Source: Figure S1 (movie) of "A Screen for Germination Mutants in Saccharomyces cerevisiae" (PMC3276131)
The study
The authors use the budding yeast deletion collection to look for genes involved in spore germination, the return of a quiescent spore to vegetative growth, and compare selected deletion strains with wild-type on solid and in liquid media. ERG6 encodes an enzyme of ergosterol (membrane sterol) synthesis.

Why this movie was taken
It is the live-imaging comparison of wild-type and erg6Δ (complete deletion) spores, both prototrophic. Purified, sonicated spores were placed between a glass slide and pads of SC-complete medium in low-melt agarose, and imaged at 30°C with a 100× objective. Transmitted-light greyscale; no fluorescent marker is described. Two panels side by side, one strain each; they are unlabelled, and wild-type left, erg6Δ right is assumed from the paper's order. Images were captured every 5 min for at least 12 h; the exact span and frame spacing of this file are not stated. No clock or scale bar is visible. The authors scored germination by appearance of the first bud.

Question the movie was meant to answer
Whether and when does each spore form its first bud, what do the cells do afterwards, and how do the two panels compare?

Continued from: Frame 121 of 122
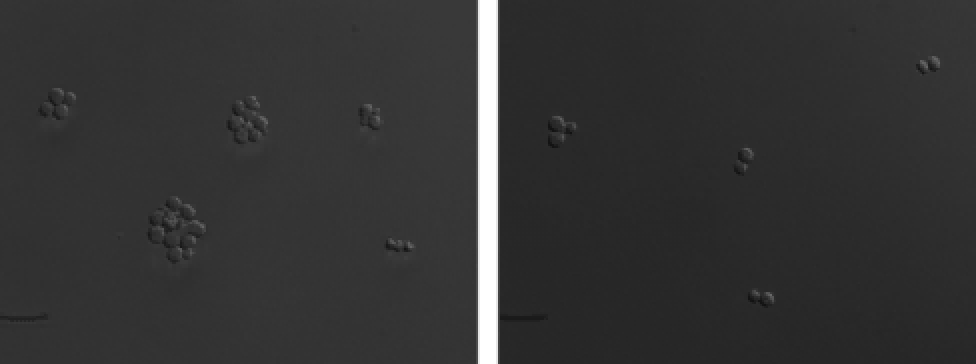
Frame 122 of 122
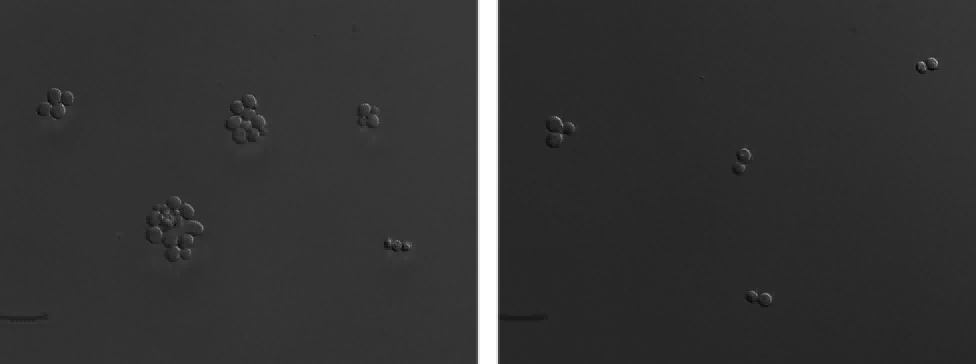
Both strains end the movie with germinated cells budding, and this last 5-minute step adds no clear new bud. The sharper view again resolves the two small buds on the right presumed wild-type germinant, so their earlier merging was compression. In the largest microcolony, the probable zygote remains a continuous dumbbell, and the material beside it is irregular and granular, unlike the smooth buds elsewhere. That supports a lysed or collapsed cell; the cause is not visible.

In presumed erg6Δ, the three germinants keep their attached buds and the adhering pair stays unbudded and no larger than at the start, as does the row of three in presumed wild-type. The movie thus ends at three of five against at least four, probably five, of eight, supporting delayed rather than abolished germination without Erg6. The samples are very small, and since imaging reportedly lasted at least 12 h, either this file is shortened or its frames are more widely spaced, so my absolute times are provisional.

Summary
A yeast spore leaves quiescence when nutrients restart its metabolism. It then remodels its wall, swells, passes Start and directs secretion into a bud. Only the swelling and budding are visible here. Times assume 5 min per frame and are provisional.

In presumed wild-type, the upper cell of the touching pair swelled and budded first, at about 3 h 40 min. The middle single spore budded at about 5 h 10 min, the left at 6 h 25 min and the right at 7 h 30 to 7 h 35 min. The pair's lower spore probably budded too, at about 6 h 10 min. These germinants built microcolonies through repeated budding, while three small adhering spores neither grew nor budded.

In presumed erg6Δ, one unusually large cell budded at about 6 h 45 min, and the two ordinary single cells at about 8 h 40 min and 9 h. Their buds then enlarged steadily, and the large cell began a second bud. The adhering pair neither grew nor budded by about 10 h.

Near the end, two cells in the largest presumed wild-type microcolony grew together into a probable zygote, and a cell beside them broke up.

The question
The movie answers this partly. At least four and probably five of eight presumed wild-type spores budded, against three of five in presumed erg6Δ. At frame 65 only presumed wild-type had budded. At frame 97 its single spores had all budded, while only the large presumed erg6Δ cell had.

This supports delayed rather than abolished germination. Single cells of both panels gained about a third in projected area before the first bud (30 to 36%), so the mutant seems to reach the same growth later. Once budding, it keeps going: a second bud followed the first by about 1 h 45 min to 2 h 5 min in the three presumed wild-type singles and 2 h 20 min in the large presumed erg6Δ cell. Few spores, overlapping timing, unlabelled panels and uncertain frame spacing prevent firm rates or final fractions. The molecular cause of the delay is not visible.

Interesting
The two cells that fused probably mated. They lie in the colony founded by two touching spores, which may have been opposite mating types. In other work germinating spores can mate even before their first bud (PMC2258198). Confidence is moderate, since overlap could mimic a neck. A cytoplasmic or nuclear marker in one mating type would test it. The neighbouring cell turned granular within about 10 minutes. I favour lysis, perhaps from a failed fusion, with low confidence in the cause. Propidium iodide and z-stacks would help.

Starting size may influence germination. Among the single cells, the larger budded earlier within each panel and the smallest budded last, yet the larger member of the presumed erg6Δ pair matched a spore that did germinate and never grew. Size is therefore not sufficient; some spores may be dead, and the large presumed erg6Δ cell may not be a spore. Confidence is low. Tracking hundreds of spores for volume and bud time, with a viability test, would separate these explanations.

Mother and first daughter budded nearly together in the middle presumed wild-type microcolony and apparently in the right germinant, but about 25 minutes apart in the left one. Usually daughters lag, because size control in G1 is more stringent for them (PMC2756959), so a first daughter that is already large may shorten its G1. Confidence is moderate for the timing and low for the cause. Imaging Whi5-GFP with a septin marker over successive generations would test it.

